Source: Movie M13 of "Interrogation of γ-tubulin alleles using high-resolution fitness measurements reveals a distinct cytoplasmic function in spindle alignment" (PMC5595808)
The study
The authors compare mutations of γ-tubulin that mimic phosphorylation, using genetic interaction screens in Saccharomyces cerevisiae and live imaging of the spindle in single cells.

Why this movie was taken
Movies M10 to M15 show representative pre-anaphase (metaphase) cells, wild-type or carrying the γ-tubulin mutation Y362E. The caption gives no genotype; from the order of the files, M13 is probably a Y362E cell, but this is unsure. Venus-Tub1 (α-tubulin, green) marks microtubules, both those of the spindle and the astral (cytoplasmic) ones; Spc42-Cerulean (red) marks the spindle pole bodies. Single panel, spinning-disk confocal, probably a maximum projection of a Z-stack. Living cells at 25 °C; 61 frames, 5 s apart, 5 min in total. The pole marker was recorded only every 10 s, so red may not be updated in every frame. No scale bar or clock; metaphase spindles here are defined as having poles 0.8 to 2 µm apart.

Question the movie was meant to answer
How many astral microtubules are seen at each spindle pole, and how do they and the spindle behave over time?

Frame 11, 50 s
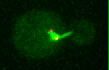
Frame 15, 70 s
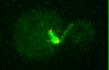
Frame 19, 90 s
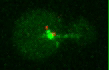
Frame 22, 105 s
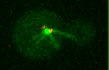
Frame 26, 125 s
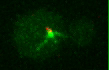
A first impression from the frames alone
A microtubule reaches well into the bud, yet the spindle retreats from the neck. Seen: the bud-directed arm crosses the neck, straightens and pivots into the bud between 75 and 105 s, while the neck-side pole and tubulin mass move deeper into the mother until about 110 s. The spindle comes back only after the arm starts to shorten (115-125 s). Known: bud-side astral microtubules usually move the spindle bud-ward through Kar9-myosin or dynein. Inference: the arm may not be engaged by motors, may push from cortex above or below the projection, or may be outcompeted by mother-side arms that appear over the same interval. Only shortening, not presence, goes with bud-ward movement.

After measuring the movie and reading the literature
Spindle backs away while its bud microtubule persists
In one mutant yeast cell the division spindle once moved about one micrometre away from the bud although a microtubule reached into the bud, and it came back as that microtubule shrank; what moved it was not tested.

A yeast spindle is normally brought to the neck by a microtubule that enters the bud and is pulled. The reader saw the reverse: a bud microtubule present while the spindle backs away. That movement is real, once, in one of six movies. The cell is Y362E cell 1 of Fig. 5a. From 70 to 110 s the neck-side pole moves 18 px and the spindle midpoint 14 px, about 1.1 um; cell drift is below 0.6 px. The spindle also tilts, but both poles and the tubulin mass shift together.

What could not be tested comes first: depth, cortical contact and motors are invisible here, so no force is shown. Two measurements speak against a simple pushing story. The mother-side arm that might push points 25-55 degrees off the spindle's path, and the retreat begins before it is clear at 90 s. Its tip lies 3-5 px inside the projected cell edge.

What is seen: the bud arm stays about 2 um long, gaining some 3 px. It swings off the upper side of the neck, is deepest at 80-90 s, and is then drawn out of the bud with the spindle. This suggests that it was not holding the spindle (about 60%). Meanwhile the mother-side arm keeps its tip near one place as its length grows from 14.5 to 23 px, as a pushing microtubule would, though a passive tether would look similar. Together with the direction problem this leaves about 40% for mother-side pushing as the main cause; bud-arm pushing, left-side pulling and random wander share most of the rest. On the return the bud arm shortens first, its tip near the neck, and the spindle follows along it, resembling end-on capture with shrinkage.

The reader's rule that only shortening goes with bud-ward movement came out against: bud-ward steps were at least as frequent during growth in six of six movies (about 33 of 68 against 20 of 52; a check, noisy). No other movie shows a comparable retreat; M14 has a weak version, and M13 itself a smaller retreat with only a short bud arm.

The source paper already proposes that surplus mother-directed microtubules push against the bud-directed one (Fig. 5e) and counts both (Fig. S4). Retractions and sweeping bud microtubules (PMC3983083), capture-shrinkage (PMC6080947) and pre-anaphase oscillation (PMC2958848) are known. What remains is one time course of known behaviour.

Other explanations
1. The bud arm itself pushes (about 20%). For: its push direction (about -170 deg) supplies the missing leftward component; it gained length, and grew while the spindle tilted at 60-70 s. Against: after 90 s its tip recedes instead of holding a contact; it is about 15 px short of the far bud edge in projection (contact in z is possible).
2. Pulling on left-side mother arms (about 15%). For: two appear by 90-105 s, on the side the spindle moves to. Against: they point left/down while it moves left/up, and their tips sweep (by eye).
3. Ordinary pre-anaphase wander (about 20%). For: a smaller retreat (11 to 17 px) at 160-200 s in the same cell with only a short bud arm; 0 of 5 other movies repeat the event. Against: the 110-s position is about 3 SD from the movie's median.
4. Artefact of drift or projection as the whole account: under 5%.
The reader's rule 'only shortening goes with bud-ward movement' came out against. Fraction of 10-s steps with bud-ward movement, arm growing vs shortening (automatic and noisy): M13 0.53 (n=15) vs 0.44 (9); M10 0.75 (4) vs 0.33 (6); M11 0.50 (10) vs 0.38 (8); M12 0.33 (15) vs 0.27 (11); M14 0.58 (12) vs 0.56 (9); M15 0.42 (12) vs 0.33 (9). In 6 of 6 the growing fraction is not lower; about 33/68 vs 20/52 overall. In the rule's favour only: mean advance in M13 is larger in shortening (0.48 vs -0.03 px) with rho -0.22; rho elsewhere -0.16 to 0.33. At 180-200 s in M11 the tracked arm grows while the spindle advances.

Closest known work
Nearest: PMC5595808 (source; opened). Same cell, same push-versus-pull proposal; it gives counts and alignment, no event-level motion.
PMC3983083 (Baumgartner and Tolic 2014; opened in part): bud-side MTs sweep, an interval between entry and pulling is measured, and rapid movements to the daughter are 'sometimes followed by similar retractions'. Differs: concerns the pole crossing into the daughter, not a mother-side arm with a stationary tip, in the passages read.
PMC6080947 (2018; passages): plus end held at a bud-tip Num1 site while shrinking and pulling the spindle. Same geometry as the return; other mutants, bud tip not neck.
PMC2958848 (2010; passages): pre-anaphase oscillations depending on cytoplasmic MTs; total travel only.
PMC6754230: search result only. Adames and Cooper 2000: not found by search.
Left as new: only the time course of one such event in a Y362E cell.

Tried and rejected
Drift and repeated frames as causes; pure tilt; the general rule linking shortening to bud-ward motion; the lower-right arm as sole driver (direction and onset). The ray tracker missed curved or short arms and jumped at 110 s; blob re-measurement is bounded by its window, and at 80-85 s and 125-130 s the blob is spindle body or remnant, unused. One script failed and was redone. No calls remained for further tests.

